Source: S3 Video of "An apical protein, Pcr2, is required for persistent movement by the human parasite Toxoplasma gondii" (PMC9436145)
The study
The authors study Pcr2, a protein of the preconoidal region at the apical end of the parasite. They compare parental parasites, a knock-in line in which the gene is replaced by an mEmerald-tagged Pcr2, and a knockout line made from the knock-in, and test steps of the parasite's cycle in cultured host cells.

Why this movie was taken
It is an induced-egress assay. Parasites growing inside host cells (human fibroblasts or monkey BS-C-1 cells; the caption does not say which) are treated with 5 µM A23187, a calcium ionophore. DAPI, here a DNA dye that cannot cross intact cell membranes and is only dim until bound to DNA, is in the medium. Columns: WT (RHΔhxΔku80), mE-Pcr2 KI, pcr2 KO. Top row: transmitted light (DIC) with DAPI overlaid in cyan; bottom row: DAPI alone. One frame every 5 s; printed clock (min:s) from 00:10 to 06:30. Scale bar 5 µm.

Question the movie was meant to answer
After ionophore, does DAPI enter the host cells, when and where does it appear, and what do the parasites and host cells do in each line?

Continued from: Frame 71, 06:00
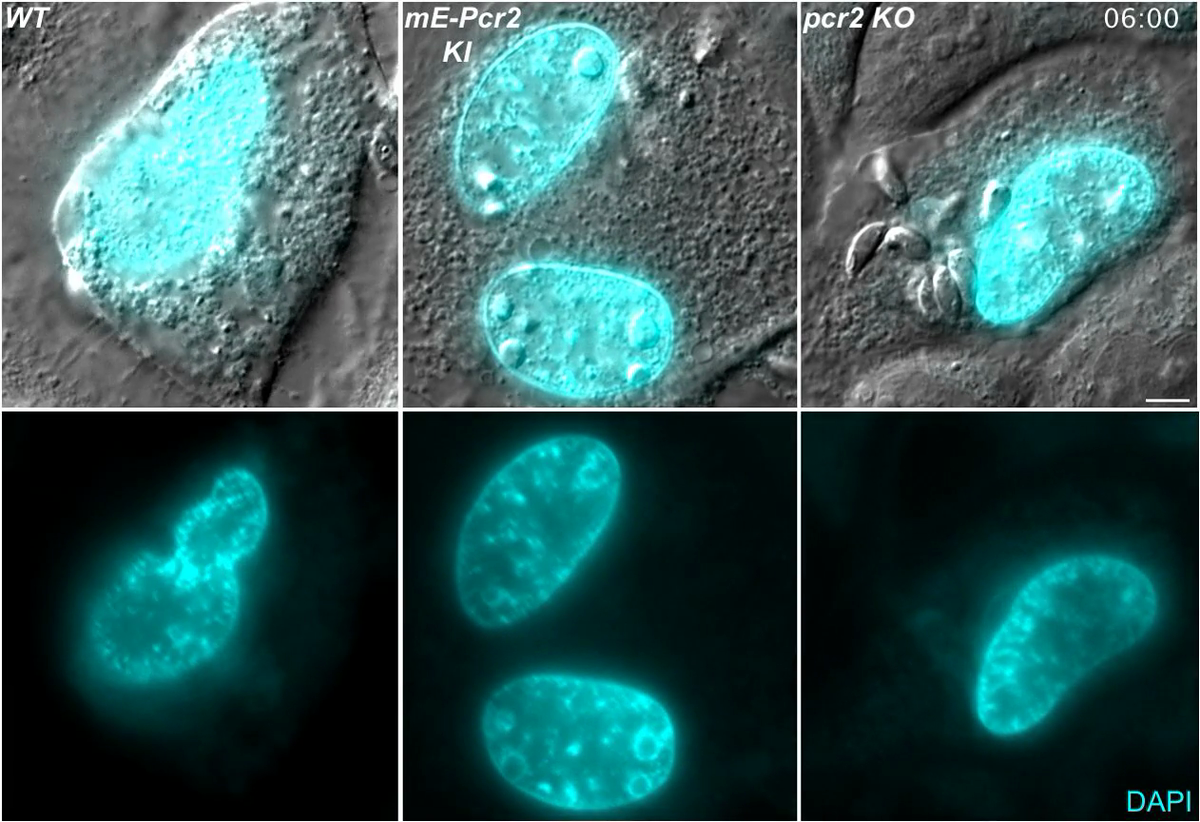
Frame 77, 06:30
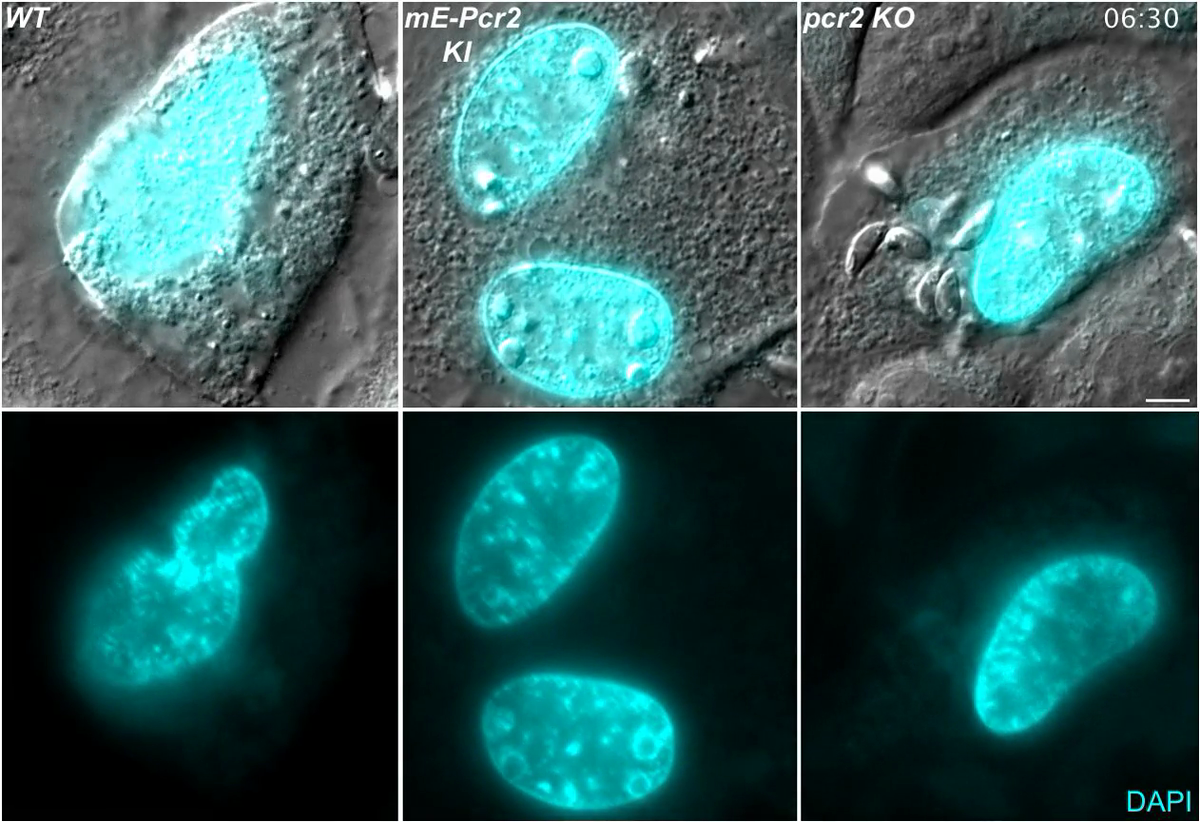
The knockout parasites end the movie still making short bursts of movement, about five minutes after DAPI reached their host's nucleus. Between 06:15 and 06:20 a parasite emerges from beneath the lower group, probably the member nearest the nucleus. It covers about one body length within 5 s, then stops just beyond the nuclear tip until 06:30. The parasite that slid along the nuclear edge swings back toward its siblings by 06:30, its second return, so its runs never add up to an exit. A fast start followed by an abrupt stop or reversal suggests that Pcr2 is needed more to sustain motility than to switch it on. Poor adhesion, a residual tether or a physical barrier could also stall them, and the movie does not measure force or secretion directly.

In WT, the compact parasite on the margin nearest the nucleus fades between 06:10 and 06:15, by departure, defocus or slipping beneath the edge. A bright body and the rounded parasite remain against the opposite margin to the end, so some escaped wild-type parasites linger at the host edge. The lysed WT nucleus keeps its dense waist, and the KI hosts are essentially unchanged.

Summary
Intracellular Toxoplasma must breach the vacuole and host membrane, then drive itself out. In other work, calcium triggers microneme secretion, including the pore-former PLP1, and activates gliding. At 00:10 all parasites are grouped and the host nuclei exclude DAPI. The WT parasites shift by 01:00, and the larger group breaks out at 01:20–01:25 as DAPI reaches the nearest nuclear edge. In the KI, DAPI stains one nucleus by 01:00 and the second by about 01:15. Its parasites loosen from 01:25 and the last clearly visible beside the upper nucleus leaves by 02:40. A few WT parasites linger at the nucleus or host margins.

DAPI stains the KO host nucleus from 01:30–01:35, but its parasites only loosen, bend, rearrange into a rosette and make short moves (04:40–04:45, 05:25–05:55 with a reversal, and 06:15–06:20). Most remain beside the nucleus at 06:30. A separate parasite roams over this host, and one, probably the same, moves off at 02:50–03:05. The opened hosts fill with DAPI, which spreads from the nuclear rims to chromatin foci and nucleolar borders.

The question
DAPI enters host cells in all three lines: nuclei stain by 01:00 in the KI, 01:20–01:25 in WT and 01:30–01:35 in the KO. It appears first along one nuclear edge, facing the parasites in WT and the KO but away from the visible vacuole at the lower KI nucleus. WT and KI parasites mostly disperse, whereas the KO clusters stay beside their opened host's nucleus. The companion egress movies show the same contrast, with knockout groups still together at 10 min.

The movie clearly separates host permeabilization from escape. It only partly explains the defect: lysis without Pcr2 suggests that secretion works and sustained motility fails, but neither secretion nor force is measured, and each line is represented by one field.

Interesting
1. KO parasites move about one body length, once within 5 s, then stop or swing back. Motility may start but stall, through interrupted actomyosin activity, poor adhesion, a residual tether or an obstacle. The separate parasite covers about 11 µm in 10 s, so longer displacement is possible outside the vacuole, if it is a gliding knockout. The movement is clear; the cause is uncertain. Tracking extracellular KO parasites with actin and calcium reporters, with and without complementation, would test it.

2. A neighbouring nucleus in the KO field stays essentially dark through 06:30 despite sharing the ionophore, although a weak haze rises in nearby cytoplasm from about 00:40. Lysis is therefore probably parasite-driven, though this neighbour's infection status is unknown. In other work, ionophore permeabilised hosts carrying immobilised wild-type parasites but not PLP1-deficient ones [PMC4223073]. I am moderately confident. Removing PLP1 in the pcr2 knockout would test this here.

3. The lysed WT host contracts, its nucleus shortens, and a notch present from the start becomes a waist with dense chromatin, while the KI nuclei keep their oval outline. Residual host actomyosin may squeeze the nucleus, or its attachments and starting shape may differ. The shape change is clear, but one cell cannot link it to genotype. Imaging host actin and lamin with and without blebbistatin across many cells would test it.

